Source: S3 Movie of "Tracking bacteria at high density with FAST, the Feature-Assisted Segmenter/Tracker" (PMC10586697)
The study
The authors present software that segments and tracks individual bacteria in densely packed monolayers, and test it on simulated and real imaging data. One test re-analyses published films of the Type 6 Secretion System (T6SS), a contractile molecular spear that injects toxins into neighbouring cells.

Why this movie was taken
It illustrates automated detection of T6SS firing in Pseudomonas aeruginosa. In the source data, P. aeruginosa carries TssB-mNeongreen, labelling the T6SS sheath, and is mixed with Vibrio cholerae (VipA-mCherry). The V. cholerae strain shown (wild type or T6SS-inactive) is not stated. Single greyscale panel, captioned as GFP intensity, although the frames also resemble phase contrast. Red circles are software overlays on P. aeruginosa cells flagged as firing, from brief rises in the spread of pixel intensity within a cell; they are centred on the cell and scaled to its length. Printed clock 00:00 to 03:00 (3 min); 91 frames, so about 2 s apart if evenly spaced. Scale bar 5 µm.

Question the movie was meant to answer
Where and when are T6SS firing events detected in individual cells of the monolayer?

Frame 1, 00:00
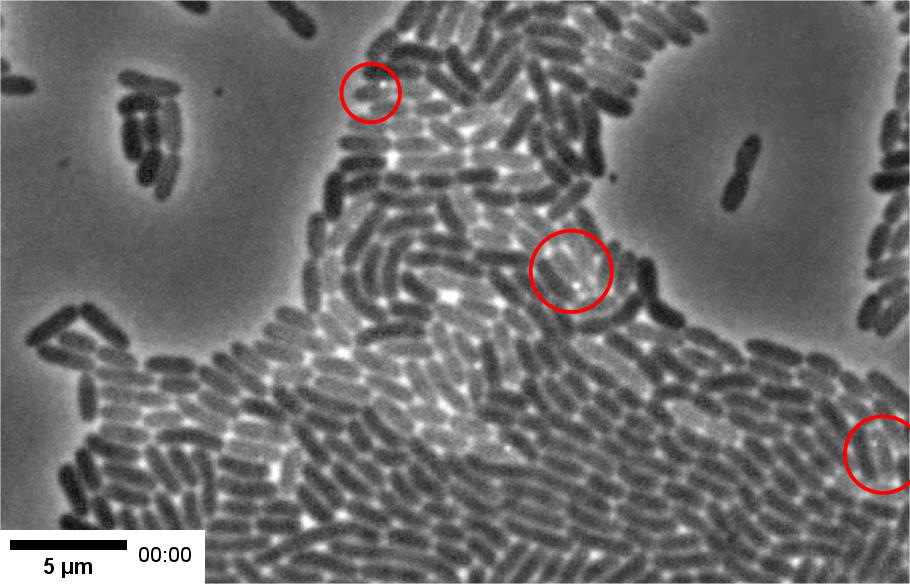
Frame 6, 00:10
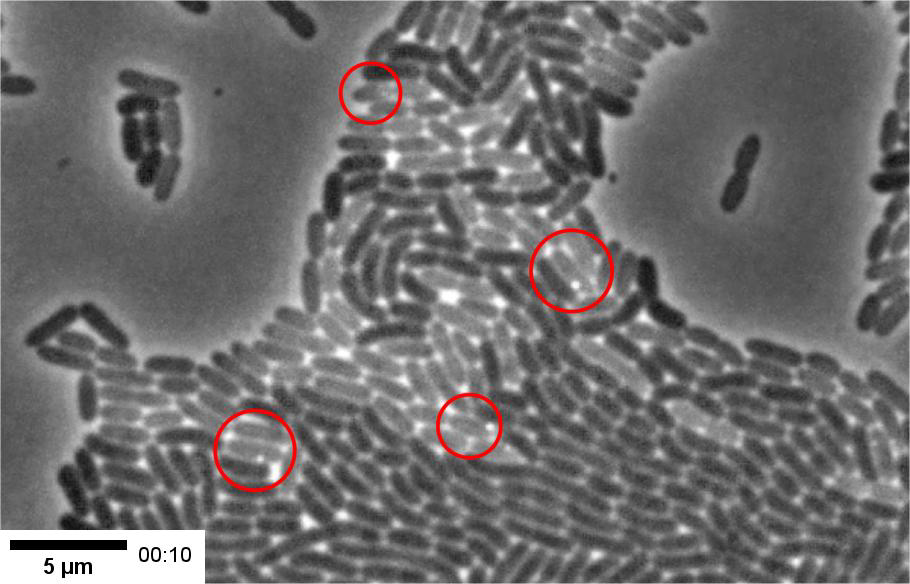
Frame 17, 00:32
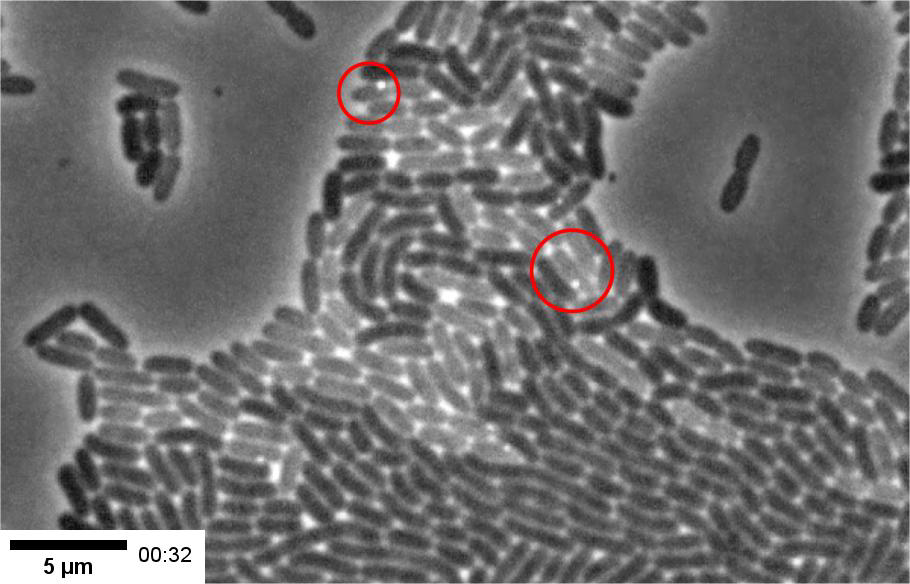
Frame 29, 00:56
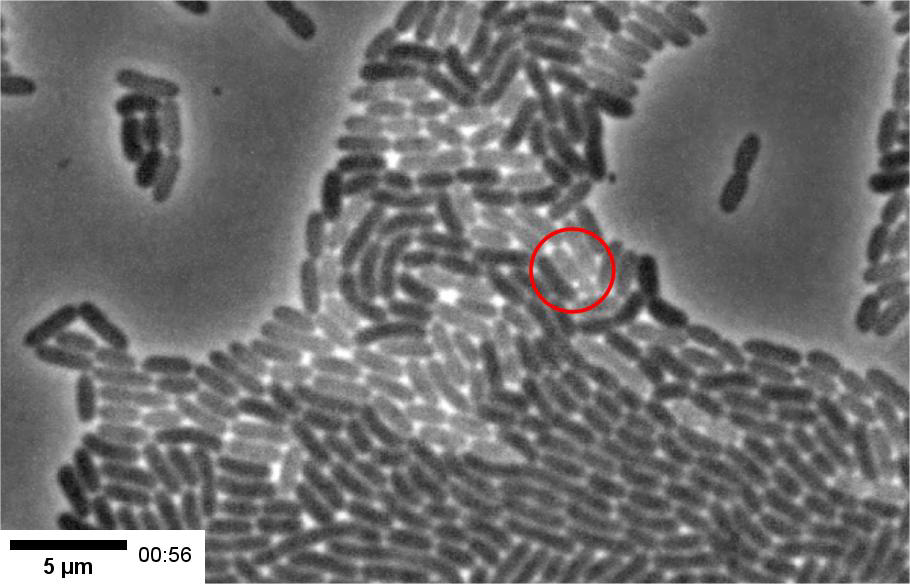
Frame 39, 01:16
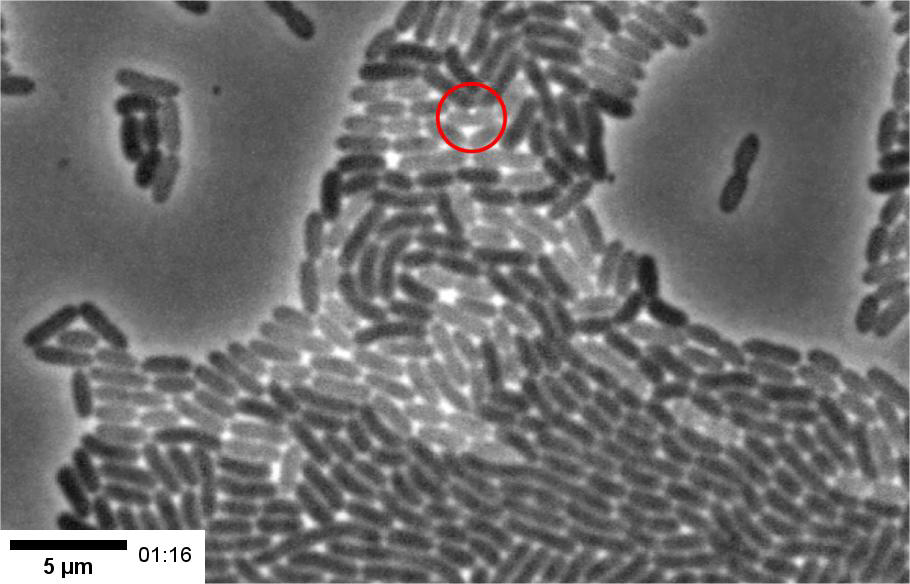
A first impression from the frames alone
Focus returns to the same subcellular site after it has visibly gone. In several cells a compact focus fades to background or near background and a new one rises at the same place: upper-left rod about 00:10 then 00:20, upper-patch rod about 01:24 then 01:38, lower-border rod about 02:04 then 02:16, tip rod about 00:40 then 01:20. The gaps cluster near 10-15 s in three cells. Repeated P. aeruginosa firing at one site is known. The movie cannot say whether the pause reflects a retained membrane complex being reloaded, subunit recycling, or renewed attack. A similar pause across cells would point to an internal reload step, because neighbour attacks should give more scattered intervals. Only a few cycles are seen.

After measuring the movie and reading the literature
Bacterial spear refires from the same spot
In 5 of 9 measured sites the glowing spot marking a molecular spear vanished for about 10 to 60 seconds and came back within about 75 nanometres of where it had been, which is the repeated same-site firing already published for this species; the pauses are too few and uneven to show a fixed reload time.

What could not be tested comes first. The film shows neither the attacking Vibrio's sheath nor a membrane-complex marker, and its inactive-Vibrio control is only plotted as an average. The proposed cause of the pause is therefore untested. The one test of regularity that could be run came out against it.

Pseudomonas aeruginosa answers an attack by building a contractile spear whose labelled sheath appears as a bright spot. The lead claims that the spot vanishes and returns at the same place after a similar pause, pointing to an internal reload step.

The first half largely holds. Of nine sites measured, chosen for their bright spots, five lost the spot to baseline for five or more frames and regained it, over six gaps. Four of the first reader's five cells are among them. The fifth, a short rod by the curved stack, dipped for one frame only and not to baseline. With a validated correction for cell movement, the new spot lay 6-74 nm from the old, mostly within the scatter of one episode; the 74 nm case is somewhat larger than its scatter. An earlier correction was faulty and is withdrawn. Neighbouring spots stayed bright in three gaps; in the lower-border gap one frame of background dimming occurred, too short to explain six dark frames. Only 3 of 4,000 random sites gave the same pattern, all over bright intercellular gaps.

The second half is not supported. Pauses were 10, 12, 12, 16, 40 and 58 s, plus 2 s in the short rod. Four of seven fall at 10-16 s, which random waiting would give in 2-5% of draws, but that window was chosen after looking and the whole set scatters as random waiting would (CV about 0.9). Seven intervals can neither prove nor refute a reload clock.

Same-site refiring is already published in the same labelled strains and co-culture: up to six contractions at one location in five minutes, median two, n = 500. One mechanical insult is enough for an initial assembly and one to seven more from the same site, so continued attack is not required, at least in that strain. The baseplate protein TssK also reassembles at one location, so a lasting local signal could hold the place; that is inference. The source paper shows one unrepeated firing in its kymograph and measures only time spent firing.

Conclusion: a real, known behaviour in five of nine measured sites. What remains new is seven interval values, too few to carry a claim.

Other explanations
1. Renewed V. cholerae attack at the same spot sets each return. For: gaps scatter. Against: one mechanical insult is enough for several assemblies, in a Delta retS strain. Not testable here, VipA-mCherry is not shown. About 25% as a contributor, mainly to the 40-58 s gaps.
2. Fixed reload time of 10-15 s. For: 4 of 7 intervals in 10-16 s, 2-5% under an exponential. Against: 2, 40 and 58 s intervals, CV about 0.9, window chosen afterwards. About 7%.
3. Retained membrane complex reused. For: positions repeat. Against: TssK, a baseplate protein, itself reassembles at the same location, so a persistent apparatus is not required; the upper-left first return is 74 nm away. Undetermined.
4. Focus, exposure, bleaching or local tilt. Global change is rejected for three gaps by bright neighbours; for the lower-border gap only by background and the one-frame length of its dip. Local tilt of one sheath is not excluded. About 4%.
5. Threshold flicker. Rejected for the 6 true gaps (5 or more dark frames); it may apply to the short rod.

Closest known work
PMC7589516 (opened), nearest: same labelled strains and co-culture, 2 s per pixel kymograms, repeated contractions at the same T6SS site, up to six in 5 min, median 2, n = 500. Left as new: only a handful of dark-interval values (7) and separations (6), with no conclusion from them.
PMC11881912 (opened): one indentation, an initial assembly then one to seven more from the same site; assembly 9 s, first response 13.2 s. Differs: mechanical trigger, Delta retS; no dark-gap statistic in the passages read.
PMC6657622 (opened): multiple rounds of TssK assembly and disassembly at one location before another is used. Differs: baseplate marker, slower kinetics.
PMC11323562 (opened): repeated dueling assemblies between sister cells.
PMC10618060 (not opened): random-walk model; abstract says firing site varies between events.

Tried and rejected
The first local motion correction stayed at zero for many frames; it was replaced by a validated one, which raised the upper-left first separation from 1.3 to 1.7 px and lowered the tip from 1.6 to 0.9 px. Global drift, exposure and focus as causes, with the weaker case of the lower-border gap noted. Short rod as a paused cycle (1 dark frame). Clustering at 10-15 s (CV about 0.9). Search for all transient maxima: mostly cell-edge movement, not used for counts. Random-site hits (476,370) and (582,339): inspected, overlie bright gaps, not counted.

